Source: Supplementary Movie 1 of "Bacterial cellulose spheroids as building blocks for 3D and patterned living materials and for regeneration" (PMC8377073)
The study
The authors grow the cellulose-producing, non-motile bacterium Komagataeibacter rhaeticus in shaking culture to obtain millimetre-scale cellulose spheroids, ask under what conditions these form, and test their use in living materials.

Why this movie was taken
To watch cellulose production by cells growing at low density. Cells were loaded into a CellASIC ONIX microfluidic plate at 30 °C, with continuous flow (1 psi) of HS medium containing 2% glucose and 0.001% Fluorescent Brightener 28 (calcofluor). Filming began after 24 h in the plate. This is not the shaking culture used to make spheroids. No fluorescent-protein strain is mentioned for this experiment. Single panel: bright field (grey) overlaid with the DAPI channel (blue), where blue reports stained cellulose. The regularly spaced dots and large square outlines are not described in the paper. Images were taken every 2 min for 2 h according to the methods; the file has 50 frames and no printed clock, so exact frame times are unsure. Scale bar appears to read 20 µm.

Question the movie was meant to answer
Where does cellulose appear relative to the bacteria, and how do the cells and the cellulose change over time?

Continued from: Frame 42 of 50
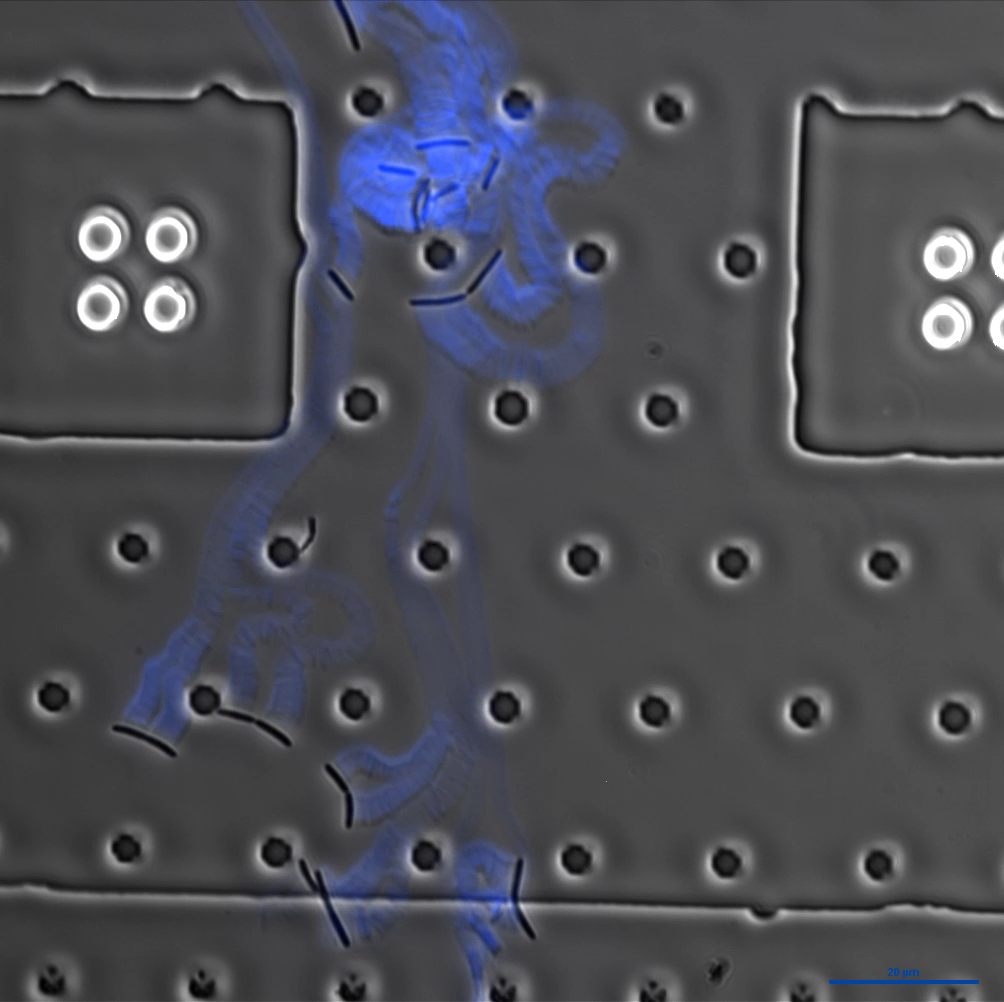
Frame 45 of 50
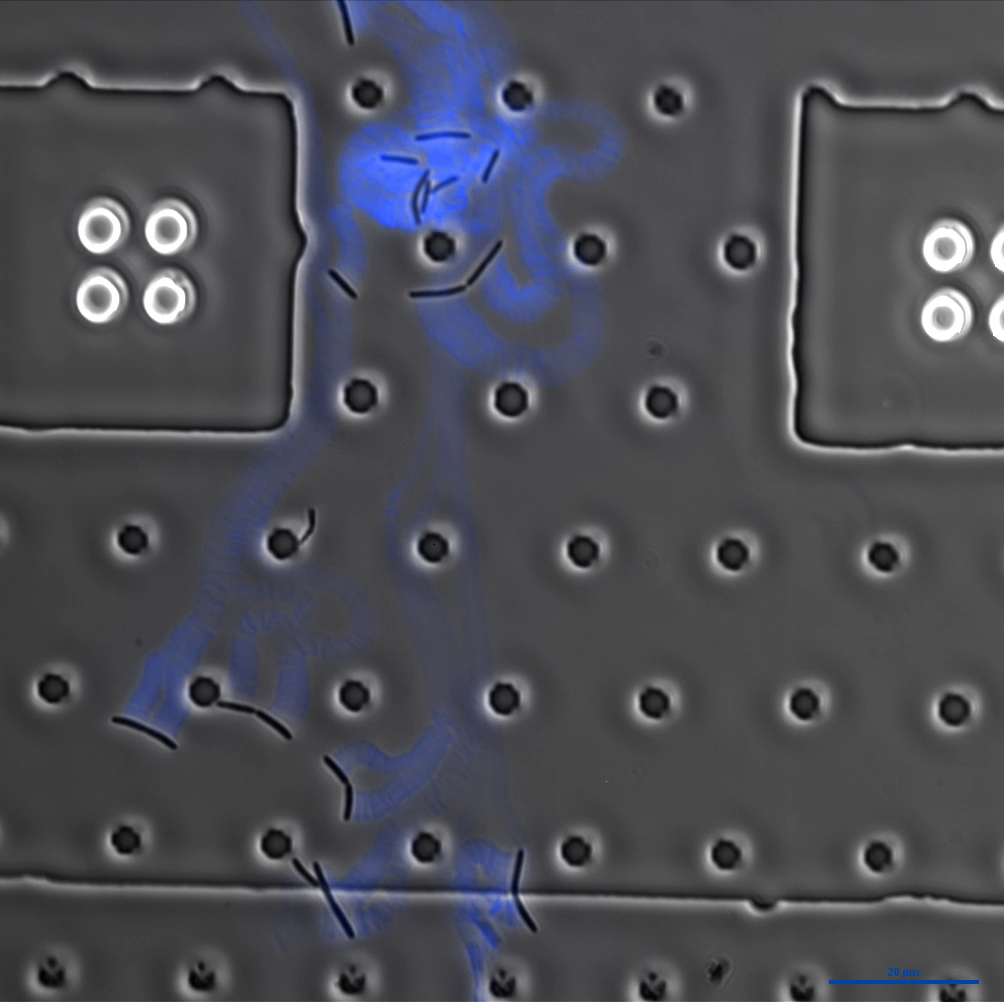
The most loosely held cells moved again, while cellulose-anchored cells mostly resisted the flow. The captured rod's free upstream end swung over 1 µm from its neighbour, mainly in the last step. This continues its earlier rotation in the same sense, carrying it about 15° past parallel. Its faint ribbon swept downstream in that same step, so drag on the ribbon probably helped turn the rod about its contact with the neighbour. The neighbour turned by about 5°, its downstream end moving toward the cellulose on its original flank. Stained material has also thickened along the opposite flank of that half, so cellulose there may be pushing it; a push from the captured rod or flow could help.

The outermost rod slid gradually about 1 µm downstream and turned roughly 5° toward broadside, again reversing its last turn, as a cell rocking on a flexible, lengthening ribbon would. The partly visible upstream cell swung its downstream tip about 0.8 µm away from neighbouring cellulose; extrusion or flow could cause that.

The joined loop sisters held still, so their upstream advance remains paused. The curved-band pair moved only about 0.3 µm at its upstream end, too little to confirm continued movement of the cells.

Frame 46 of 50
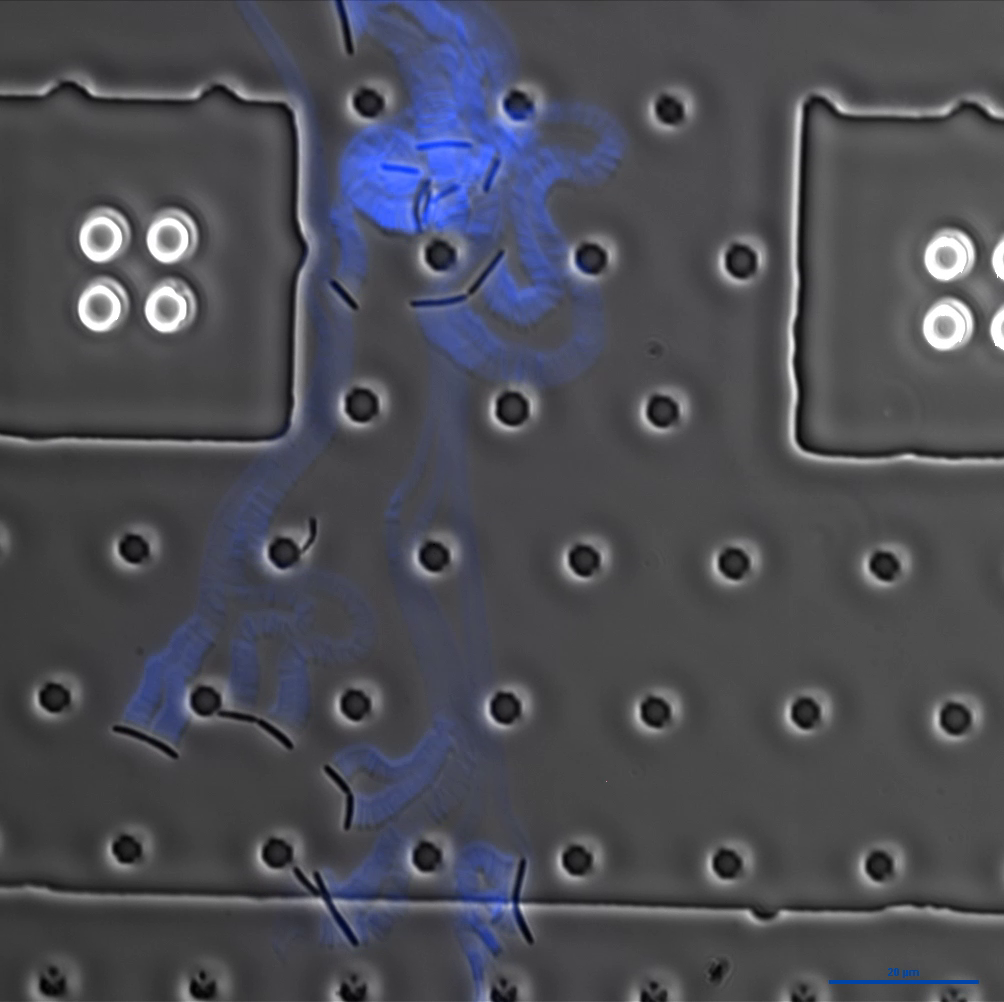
The cellulose-anchored cells are close to rest over this step: relative to the posts, the loop sisters, the curved-band pair, the cells in the dense mass and the captured rod all keep position to within about 0.3 µm, so any new cellulose was too little to push them measurably.

The exception is the pair at the downstream edge, whose lower sister swung its free end roughly 0.7 µm back toward the cellulose side while the joint held, opening the bend by several degrees. Flank output should do the opposite, so drag drawing that end closer to the flow axis, or recoil of the joint, is likelier; the earlier sharpening of this bend was therefore at least partly reversible.

The outermost rod barely moved. Sharper focus shows its strip as a cross-banded ribbon several micrometres long, ending on the rod's flank. No such strip was visible early on, so the rod has probably been paying out cellulose while drifting downstream, rather than merely stretching a fixed tether.

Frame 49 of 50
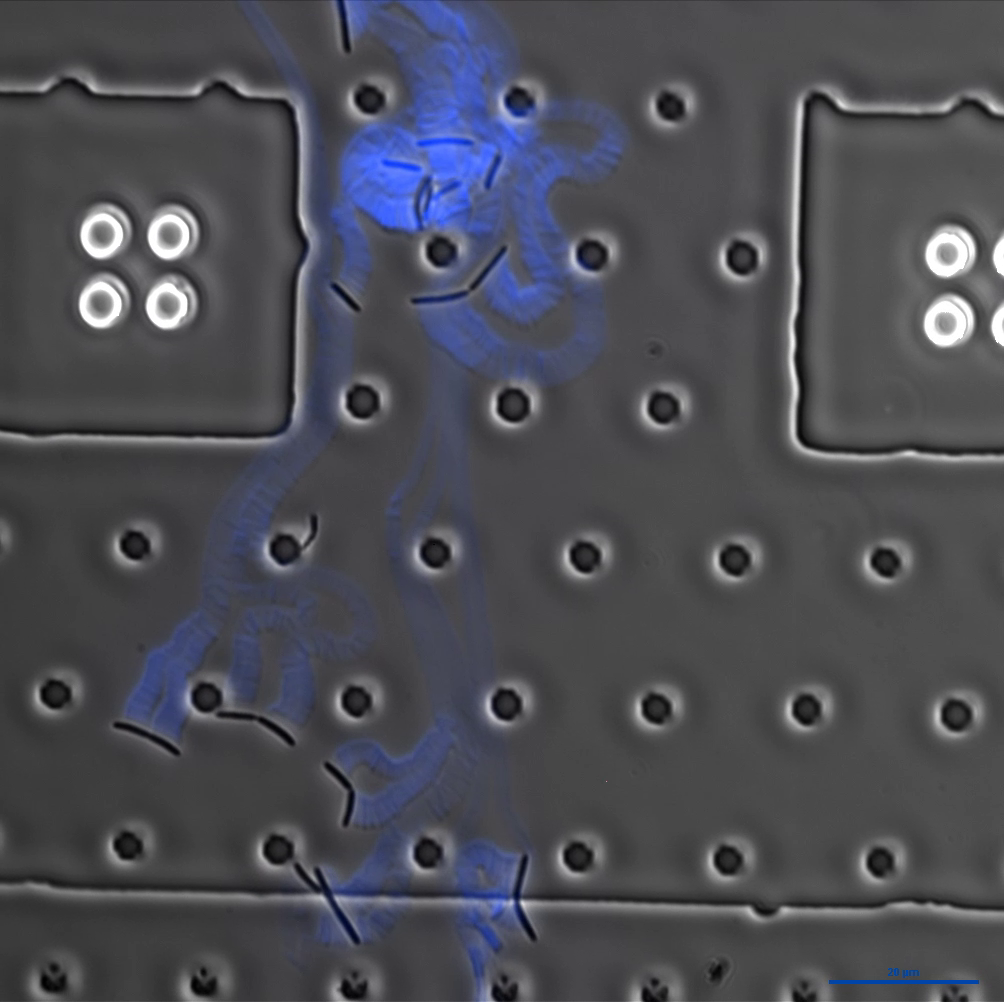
Flow and cellulose output both still act on these cells, but only the least restrained ones move measurably. The outermost rod slid another 0.7 µm or so downstream relative to the posts, without turning, at the end of its cross-banded ribbon. The older part of that ribbon kept its place, so the rod is probably adding cellulose at its flank as drag carries it, rather than taking up slack.

In the pair beside the leftmost band, the inner sister's free end swung roughly 0.8 µm away from its cellulose and off the neighbouring post, while her partner held still. Uneven flank output would do this, but that direction is also downstream, so drag remains possible.

The pair at the downstream edge shifted its lower free end about 0.4 µm away from its cellulose, partly reversing the last swing. That suits a flexible joint, but is near the measurement limit. The loop sisters, the captured rod and the cells in the dense mass stayed put, so the older network still anchors most of them.

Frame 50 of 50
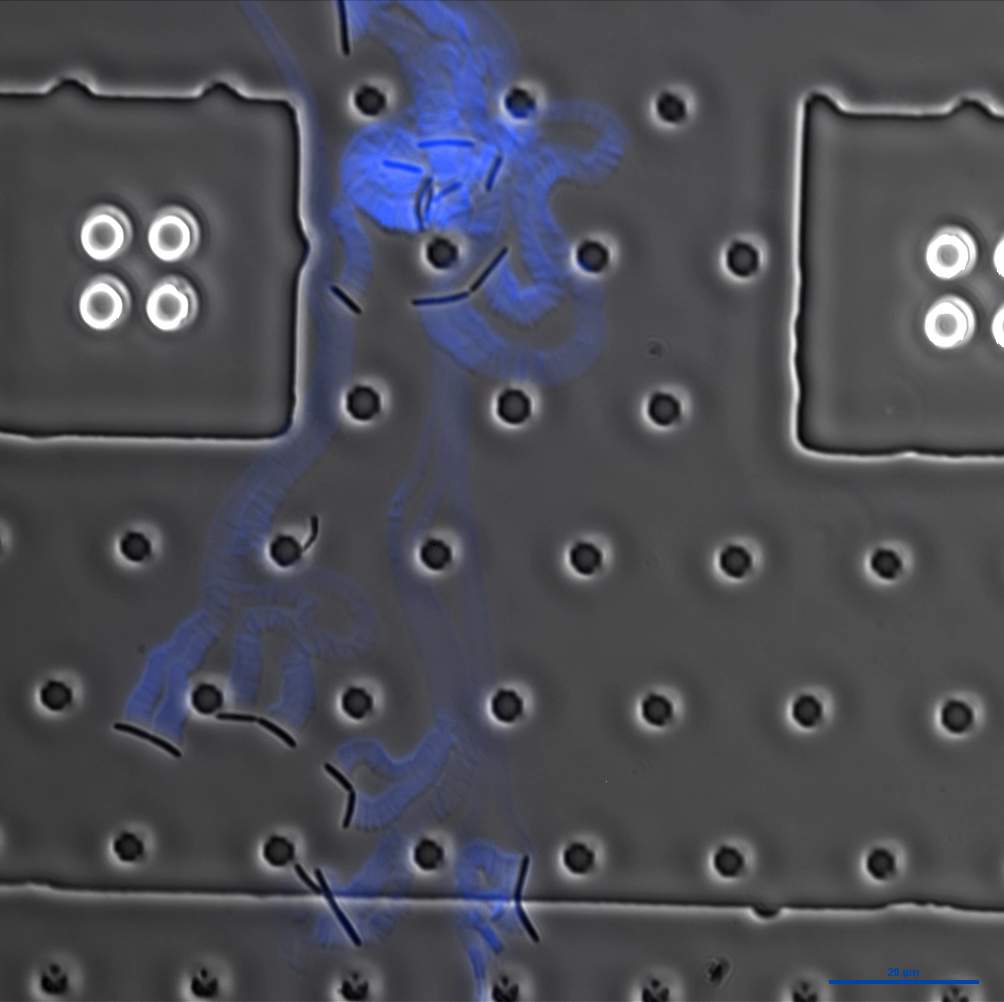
The cells are essentially at rest over this last step. Relative to the posts, the loop sisters, the band-ending pairs, the captured rod and the cells in the dense mass all hold position. The outermost rod moved downstream by at most 0.2–0.3 µm, which is within error, so its slide neither clearly continues nor stops. Any cellulose added in about 2 min was too little to displace these cells measurably.

The filming ends with cellulose leaving one flank of most free-lying cells, but several bands are now forked, with one strand behind each half of a long or divided cell. The neighbour of the captured rod is an exception, with stained material on both sides of its downstream half. The outermost rod's lengthening ribbon, and the strands pushed back and folded behind anchored cells, are the best evidence that output continued; the loop sisters' earlier upstream advance agrees. Whether extrusion alone can propel these non-motile cells remains open: flow was always present, and stain brightness does not measure synthesis rate. The cross-bands also remain unexplained; folding or uneven output could produce them.

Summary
Komagataeibacter rhaeticus* cells turn glucose into cellulose ribbons that leave along the long flank, while growing and dividing. After 24 h in the chamber, frame 1 shows ribbons about one cell length wide behind several cells. Frame times are approximate, at about 2 min per frame.

Output continues all through the movie, whether or not the cell moves. The outermost rod advances about 11 µm between frames 10 and 50 (about 0.13 µm/min), laying down a ribbon whose older part stays fixed. Behind the anchored pair beside the leftmost band, marks on the ribbons slide back 7–9 µm between frames 15 and 50 (about 0.1 µm/min). The loop sisters turn and advance partly upstream, then pause after about frame 34. A rod torn from the dense mass lodges downstream by frame 10 and shows its own faint ribbon by frame 34. Cells lengthen roughly 1.4–1.5-fold, and by frame 34 a rod on the curved band is notched into a pair. Embedded cells in the mass slowly turn.

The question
The movie answers where clearly. Cellulose lies on one flank of most free-lying cells and piles up in the dense mass (frames 1–50), as in related species, where ribbons lie on one side along the long axis (PMC7811197). The captured rod's neighbour is a late exception, with stain on both sides of one half (frames 41–50). Change over time is also answered: ribbons lengthen behind moving cells, fold behind held ones, and fork along growing and dividing cells. Stain behind the leftmost cell and its neighbouring pair rose more than twofold while an old strand faded slightly. What drives movement stays open: upstream motion of the loop sisters favours a push from cellulose, but flow was always present. Calcofluor marks accumulated cellulose, and it can disrupt fibril assembly and raise synthesis (PMC3235090), so these rates may not be natural.

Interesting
1. Ribbons fork at midcell. The curved band and the leftmost band each gain a central gap; in the curved band it shows before the cell is clearly notched (frames 21–34), and the leftmost cell is still not clearly notched at frame 50. Export may stop at the future division site, so ribbons record lineage. Sure of the forks, less of the cause. Test: image a septum marker and tagged synthase with the ribbons.

2. Held cells push their ribbon back instead of moving. The outer loop behind the anchored pair bulged about 6 µm by frame 21 while other loops stayed fixed, at a rate similar to the free rod's advance. Output may depend little on whether the cell is free. Fairly sure of the folding; flow could help. Test: stop the flow, or compare a synthase mutant.

3. A drifting cell can re-anchor and spin. The captured rod shows faint new cellulose on its outer flank about 40–50 min after lodging, then turns as this ribbon sweeps downstream (frames 34–45). Moderately sure, because the stain is faint. Test: release cells on purpose and time when stain first appears.

